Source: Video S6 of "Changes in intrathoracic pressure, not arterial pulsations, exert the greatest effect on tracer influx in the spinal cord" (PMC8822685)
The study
In anaesthetised Sprague Dawley rats, the authors change breathing, blood pressure or heart rate separately and follow tracers injected into the cerebrospinal fluid (CSF) around the spinal cord.

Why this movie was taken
It belongs to a set of live two-photon movies, one per condition, taken over the upper thoracic cord through a window. By its caption this rat is tachycardic; such rats were mechanically ventilated and electrically paced to about 500 beats/min. Blue: 1 µm fluorescent microspheres injected into the CSF at the cisterna magna. Green: dextran injected into the blood to outline vessels (probably fluorescein). Crosses mark manually tracked microspheres, dotted lines their tracks; static spheres were not tracked. The caption says white crosses but they look green here, so the match rests on file number. Single panel, x-y view; printed clock 0.40 to 17.23 s, 41 frames, about 0.42 s apart. Scale bar 50 µm.

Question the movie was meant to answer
How, if at all, do microspheres in the CSF move, relative to the vessels, in a rat with a raised heart rate?

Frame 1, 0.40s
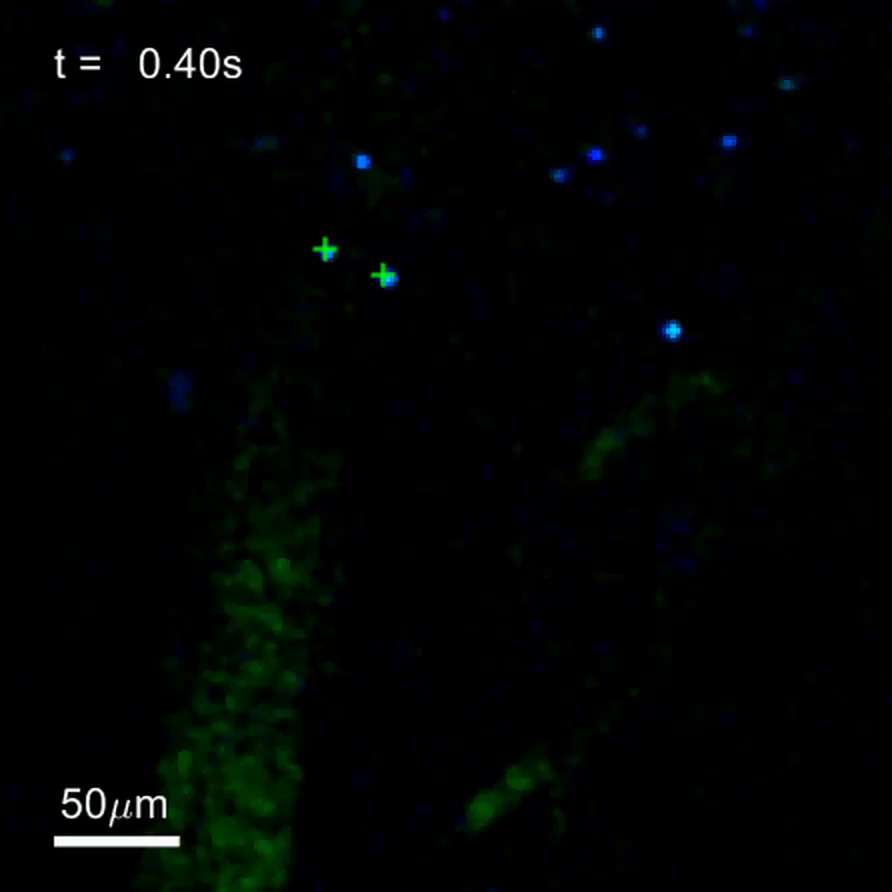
The upper thoracic cord lies under CSF that fills the subarachnoid space and, in other work, extends into perivascular spaces around vessels on and entering the cord. Each heartbeat distends arteries, and that pulsation is thought to stir or drive nearby CSF, while breathing and slower pressure changes also push it. Here pacing raises heart rate to about 500 beats/min with breathing set by a ventilator, so the experiment asks whether faster pulsing alters CSF transport. At that rate a beat lasts only about 0.12 s, so frames further apart than that cannot follow a single pulse.

At the start, blood dextran outlines one large vessel, about 50-60 µm wide, that fades toward its upper end, probably as it leaves the focal plane, plus short segments of vessels around 10 µm wide. Whether the large one is an artery or a vein cannot be told from this frame. About a dozen microspheres lie scattered, mostly beyond the visible end of the large vessel rather than lining its walls. Two near that end are marked for tracking, so the authors found them mobile; whether the unmarked ones drift freely or are stuck to pia or arachnoid is open. A single frame shows no motion yet.

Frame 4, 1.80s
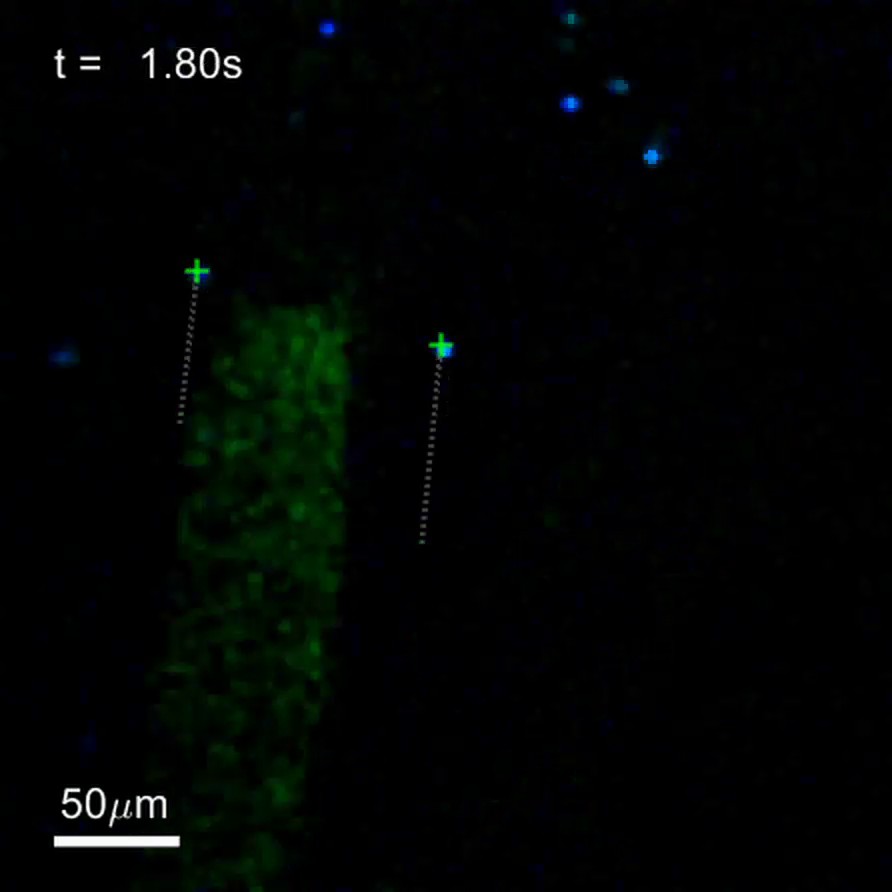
CSF around the cord is being carried fast and in different directions at different moments. From 0.40 to 0.44 s two neighbouring microspheres travel nearly in parallel for about 35-38 µm (roughly 0.9 mm/s), obliquely: partly toward the visible vessel's lower end and equally sideways, toward the small vessels. From 1.76 to 1.80 s spheres on either side of the large vessel run 60-80 µm along it toward its upper end, about 1.5-2 mm/s. Diffusion would move a 1 µm sphere only a fraction of a micrometre in 0.04 s, so this is bulk, probably oscillatory, flow.

The cord moves too: the large vessel fades and returns while the small vessels come and go, so tissue is crossing the focal plane. The vessels shift much less in-plane than the spheres, so CSF is moving relative to them. Unmarked spheres also change between frames, which could mean flow or only a new plane. Each pair of frames spans about a third of a beat. Heartbeat and ventilation could both contribute; these brief samples cannot separate them or give net flow.

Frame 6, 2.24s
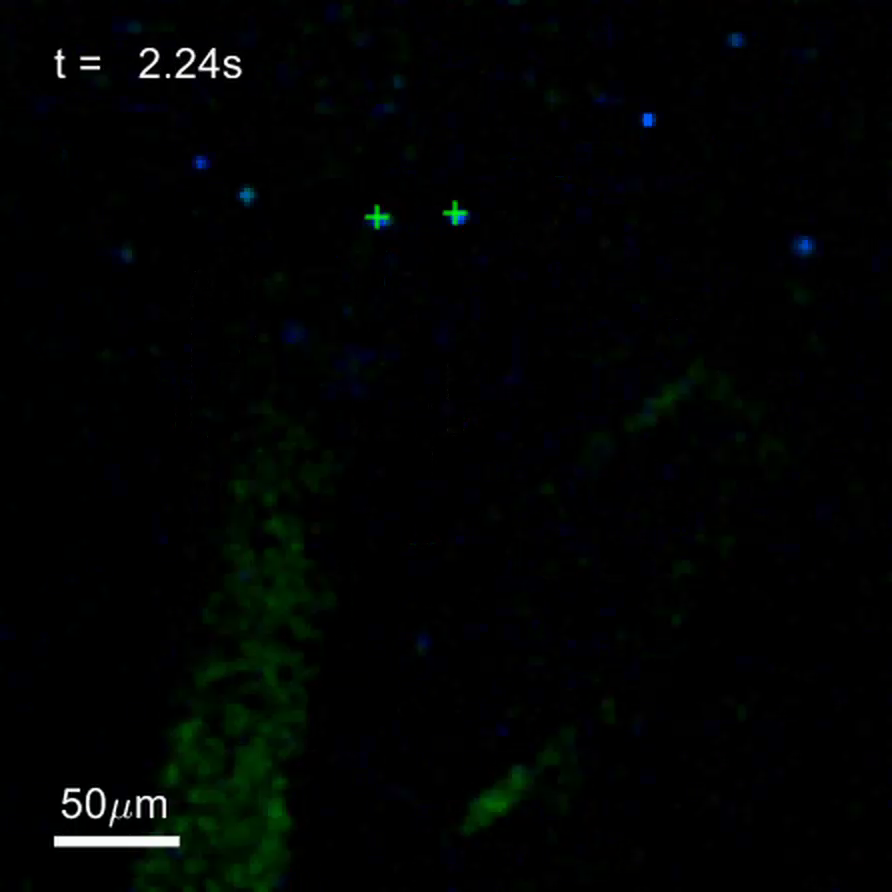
The CSF reverses direction within a single heartbeat. After their 60-80 µm run at 1.76-1.80 s, the same two microspheres travel about 30-40 µm back by 1.84 s, at roughly 0.75-0.95 mm/s. A paced beat lasts about 0.12 s, while a ventilator breath in related rat work takes about a second (50-60 breaths/min, PMC13403395), so this turnaround probably follows the arterial pulse. Breathing may still add a slower push. The fluid recovers only about half of the outward run before the track ends, too little of the cycle to show net transport.

The cord moves just as quickly: the large vessel lengthens into focus in the same 0.04 s and has lost its upper part again by 2.24 s. The sphere on the left side of this vessel also swings toward it as its visible edge retreats, but narrowing and a changed focal plane look alike here. Two newly marked spheres beyond the vessel have no path yet.

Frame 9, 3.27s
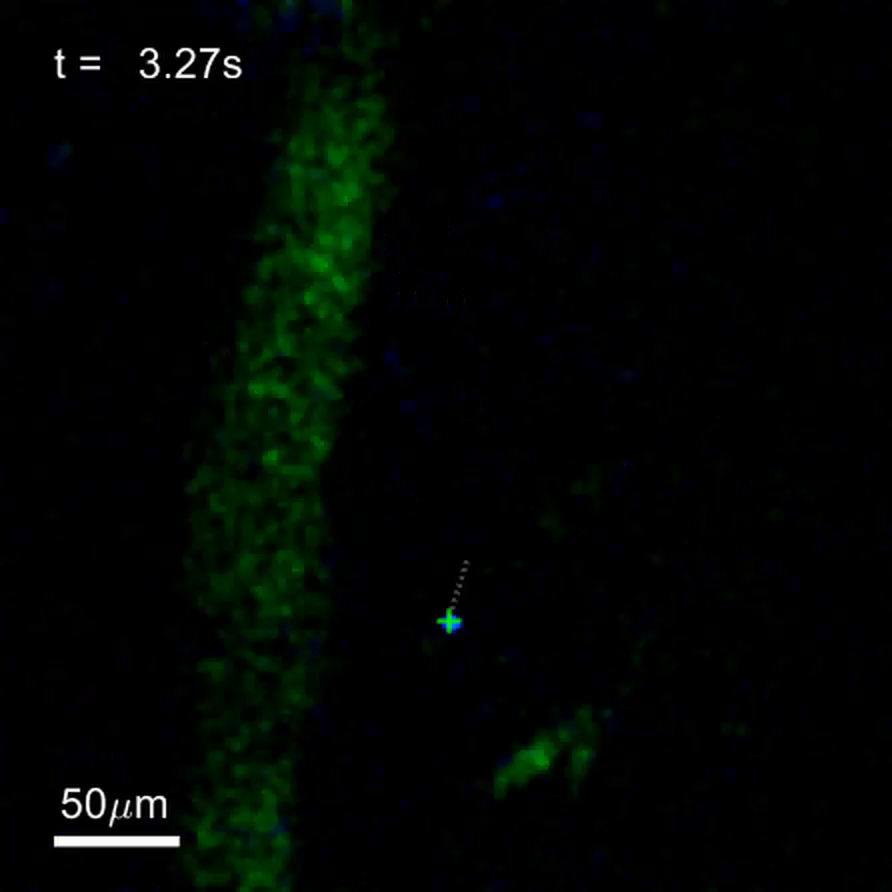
CSF again surges along the cord, and separate brief samples now share a direction. From 2.24 to 2.27 s the two marked microspheres run about 30-35 µm toward the visible vessel's lower end, closing their separation from about 30 to 20 µm, so the flow is not perfectly uniform. About a second later another sphere travels 25 µm the same way, roughly parallel to the large vessel. All move near 0.7-1 mm/s. This sphere is some 50 µm from the visible vessel edge, so flow reaches beyond a thin perivascular sheath.

Meanwhile the large vessel nearly vanishes at 2.27 s, then fills most of the field's length by 3.24 s. The cord and focal plane are therefore still shifting relative to each other, and some sphere appearances and losses probably reflect depth changes. Matching directions do not show net flow: each burst samples only part of a beat, at an unknown cardiac and ventilator phase, and the earlier reversal shows that such runs can be undone.

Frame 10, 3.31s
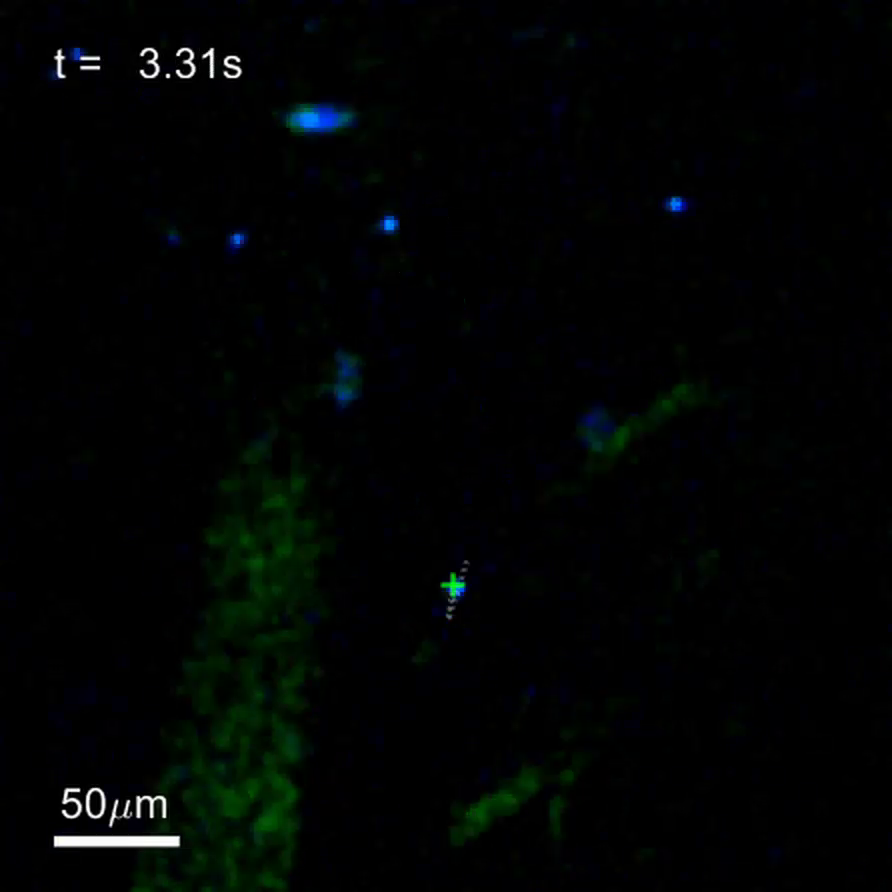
The CSF beside the large vessel reverses again. The tracked microsphere, which had run 25 µm toward the vessel's lower end, comes back about 15 µm by 3.31 s, almost along its own path and at roughly 0.4 mm/s, slower than the outward run. This is the second turnaround within about 0.07 s, less than one paced beat. It strengthens the case for back-and-forth flow driven by the arterial pulse, although the track covers too little of the cycle to measure net displacement.

The cord shifts at the same time. The large vessel loses its upper half while a cluster of unmarked spheres, one bright elongated body and a small vessel segment come into view; stuck spheres entering focus with the tissue would look the same as free ones. The lower small vessel's visible part slides the opposite way to the tracked sphere, so tissue motion seen in-plane does not simply explain the reversal, though an obliquely cut vessel can seem to slide as depth changes.

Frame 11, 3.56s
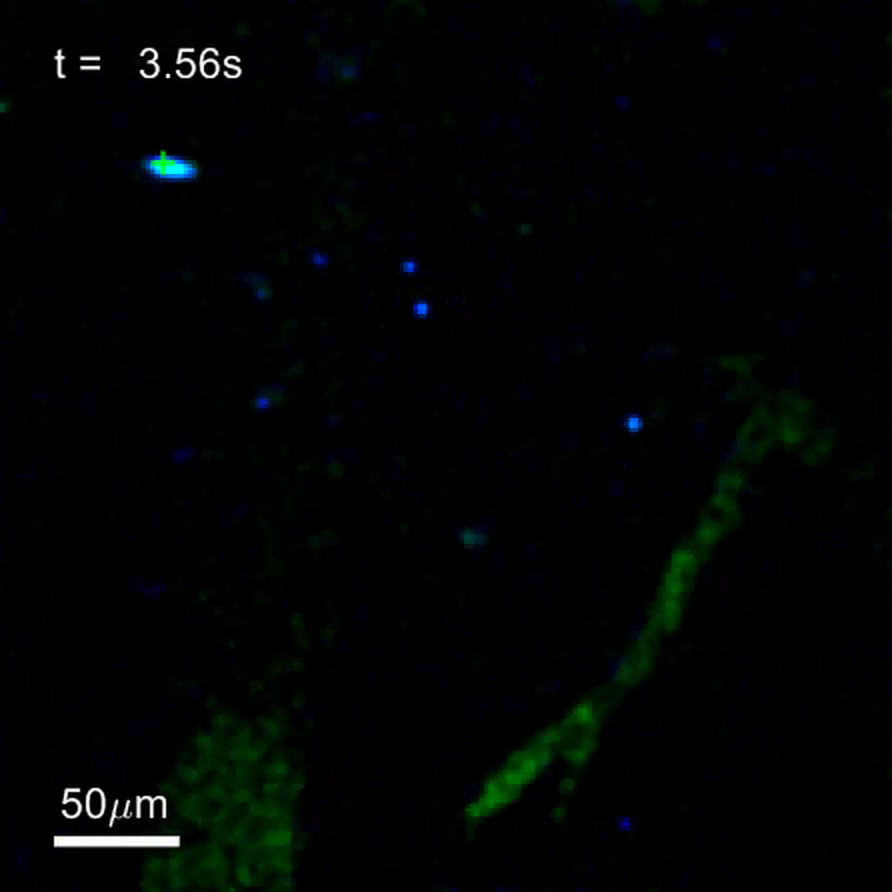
The cord and its vessels have shifted in depth relative to the focal plane. The large vessel keeps only its lower end, while a vessel about 10 µm wide, seen mainly as a short forked piece at 3.31 s, is now continuous for about 200 µm. Opposite changes in the two vessels argue against dye loss or general constriction and fit tissue crossing the plane at different depths. They also support the earlier caution that a tilted vessel can seem to slide. If pacing holds near 500 beats/min, 0.25 s is about two beats, so cardiac phase should nearly repeat; the different plane hints at a slower contribution, probably ventilation.

The authors now mark a bright elongated particle about 20 µm long, perhaps a clump of microspheres or one smeared by motion during scanning. It may be the similar body seen 60 µm away at 3.31 s, but with no path drawn and two beats elapsed, this interval gives no CSF velocity.

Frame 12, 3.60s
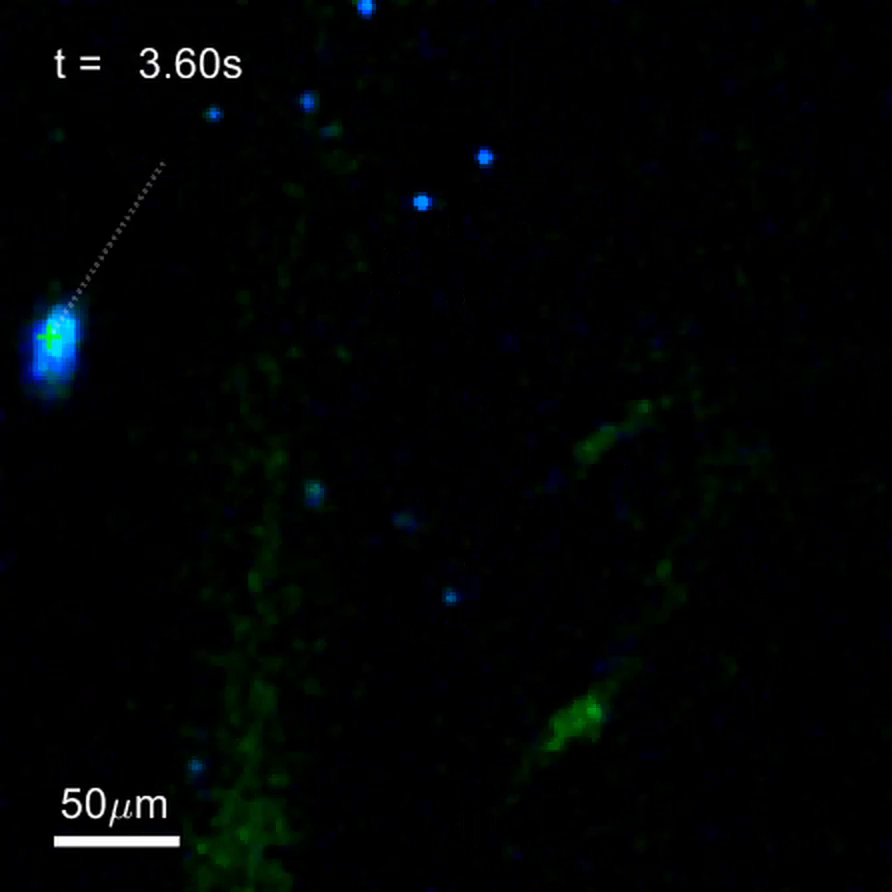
The CSF makes another fast run, with a component toward the large vessel's lower end and another sideways, away from that vessel. The authors' track carries the bright body about 80 µm in 0.04 s, roughly 2 mm/s, if both marks are the same particle. The small vessel keeps its course to within about 5 µm sideways, although its fork is no longer visible and sliding along its own axis could go unseen, so tissue displacement is unlikely to account for the whole run. The body changes from lying across the large vessel's axis to lying along it and looks larger; a tumbling clump of microspheres rising into focus would fit, though scanning can distort a moving object. The single spheres cannot be matched confidently, so whether nearby CSF moves the same way is unknown.

The small vessel breaks into pieces while the large one reappears as a faint, narrower strip, probably a grazing section rather than constriction. Such a depth change within a third of a beat suggests that a quick, probably pulse-driven, cord movement adds to any slower one from ventilation.

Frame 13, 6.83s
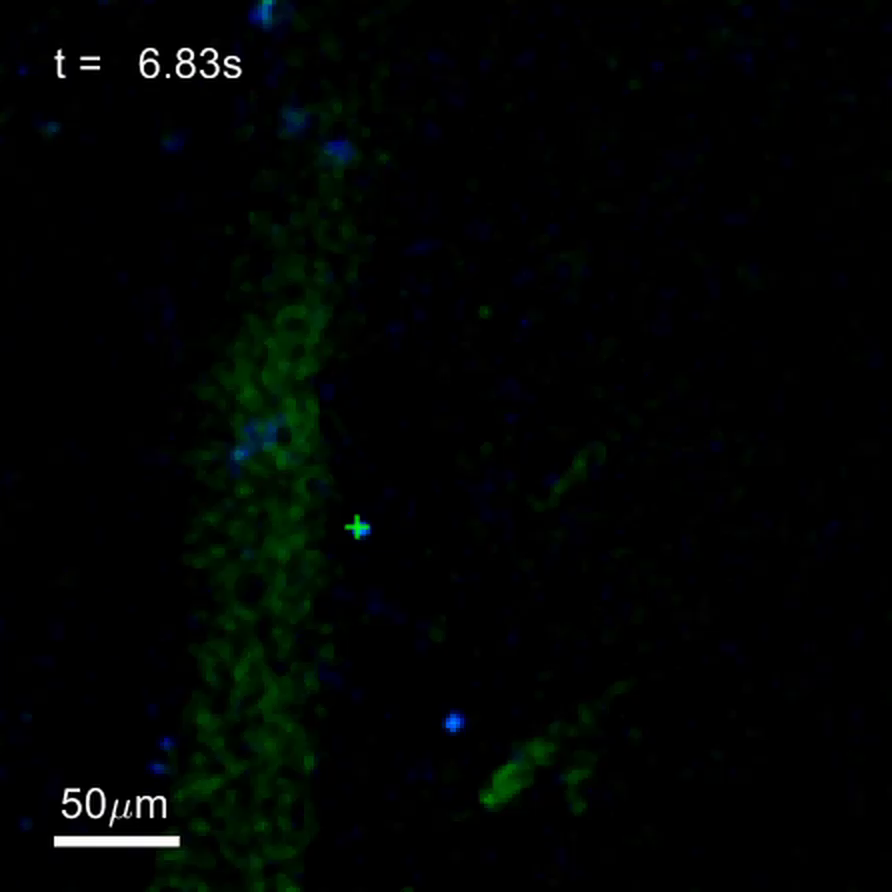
The cord has settled at another depth relative to the focal plane, and the large vessel is again visible for about 280 µm at its original 50-60 µm width. Full recovery of the lumen supports reading the faint strip at 3.60 s as a grazing section rather than constriction. The visible pieces of the small vessel lie about 25-35 µm further toward the large vessel's lower end, displaced mostly along their own axis, while the large vessel barely shifts sideways. A tilted vessel cut at a new depth would look like this.

Roughly 27 paced beats have passed, so spheres cannot be followed across the gap, and the bright body is gone, either carried off or out of focus. The authors now mark a sphere about 15 µm from the large vessel's edge, the right place to sample CSF next to the vessel, but it has no path yet. A dim patch of signal in the microsphere channel overlies the vessel, perhaps spheres on or just above its wall; whether they are stuck is unknown.

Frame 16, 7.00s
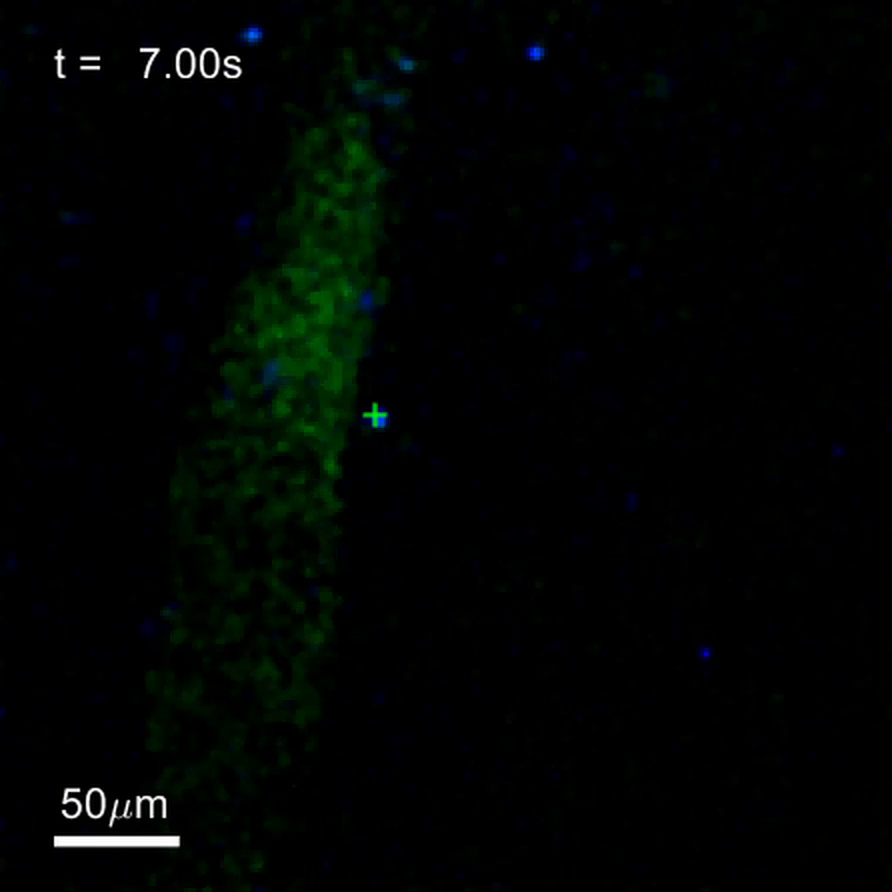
The CSF right beside the large vessel also moves back and forth within one beat. The marked microsphere runs about 50 µm along the wall toward the vessel's upper end by 6.87 s, at roughly 1.2 mm/s, then returns about 14 µm and drifts slightly outward by 6.92 s. It stays about 10 µm from the visible edge, so the path follows the vessel, though whether this is a bounded perivascular space or open subarachnoid CSF cannot be told.

At 7.00 s the authors start a new mark without joining it to the old track. It lies only about 4 µm from the 6.87 s turning region, roughly one paced beat earlier. If it is the same sphere, the flow nearly repeats with each beat and carries little forward, but identity is unproven.

The large vessel loses and regains its upper length while the small vessels vanish, so the depth still shifts within a beat. Its edge moves sideways only a few micrometres, but its featureless lumen could hide sliding along its axis.

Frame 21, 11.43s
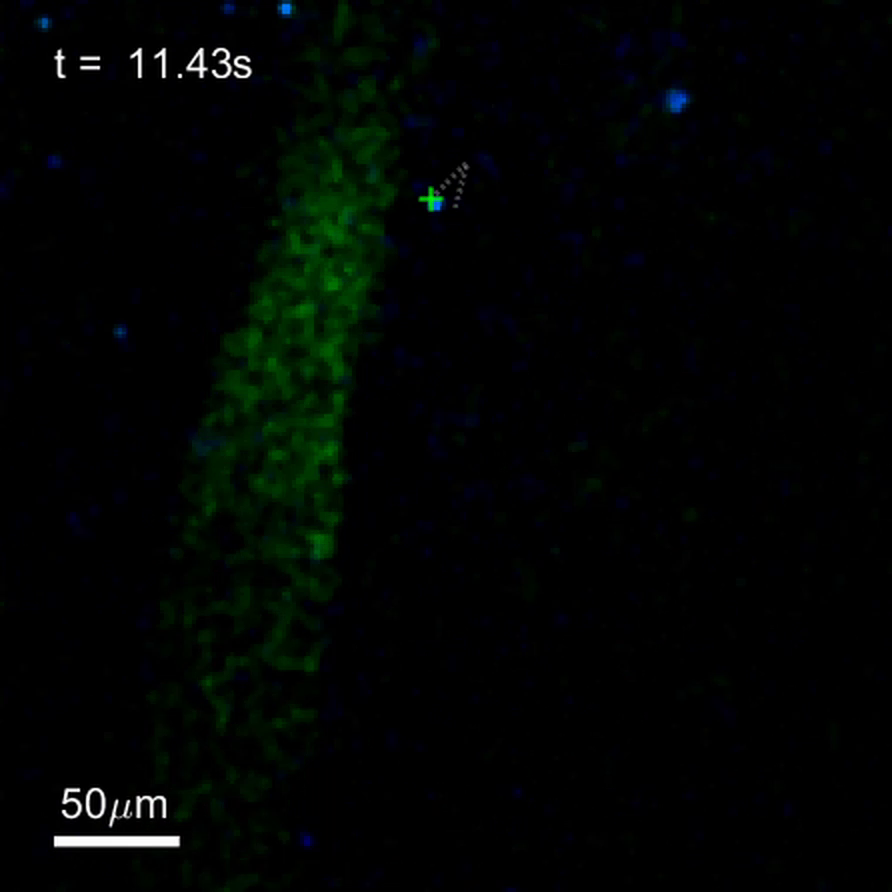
The CSF beside the large vessel makes another fast run, now toward the vessel's lower end. The marked microsphere goes about 29 µm and then 41 µm along the wall from 7.00 s, at roughly 0.7 and 1.0 mm/s. The printed 7.40 and 7.80 s probably stand for 7.04 and 7.08 s, because this clock misplaces the zero. The whole 70 µm run therefore takes about two thirds of a beat and is a pulse-like surge, not a slow drift. If this is the sphere tracked earlier, it has reversed its upward run of about 6.87 s and passed that run's start by some 23 µm, so any single phase of the beat can look like transport.

After a gap of more than 4 s, another sphere runs about 19 µm toward the upper end, then about 21 µm back and toward the vessel by 11.43 s. The large vessel's edge swings out and partly back over the same interval, so tissue motion may contribute to the sideways part. Its apparent width near the sphere jumps from about 55 to 70 µm and then to about 50 µm, more than arterial pulsation would normally give, so changing depth is likelier.

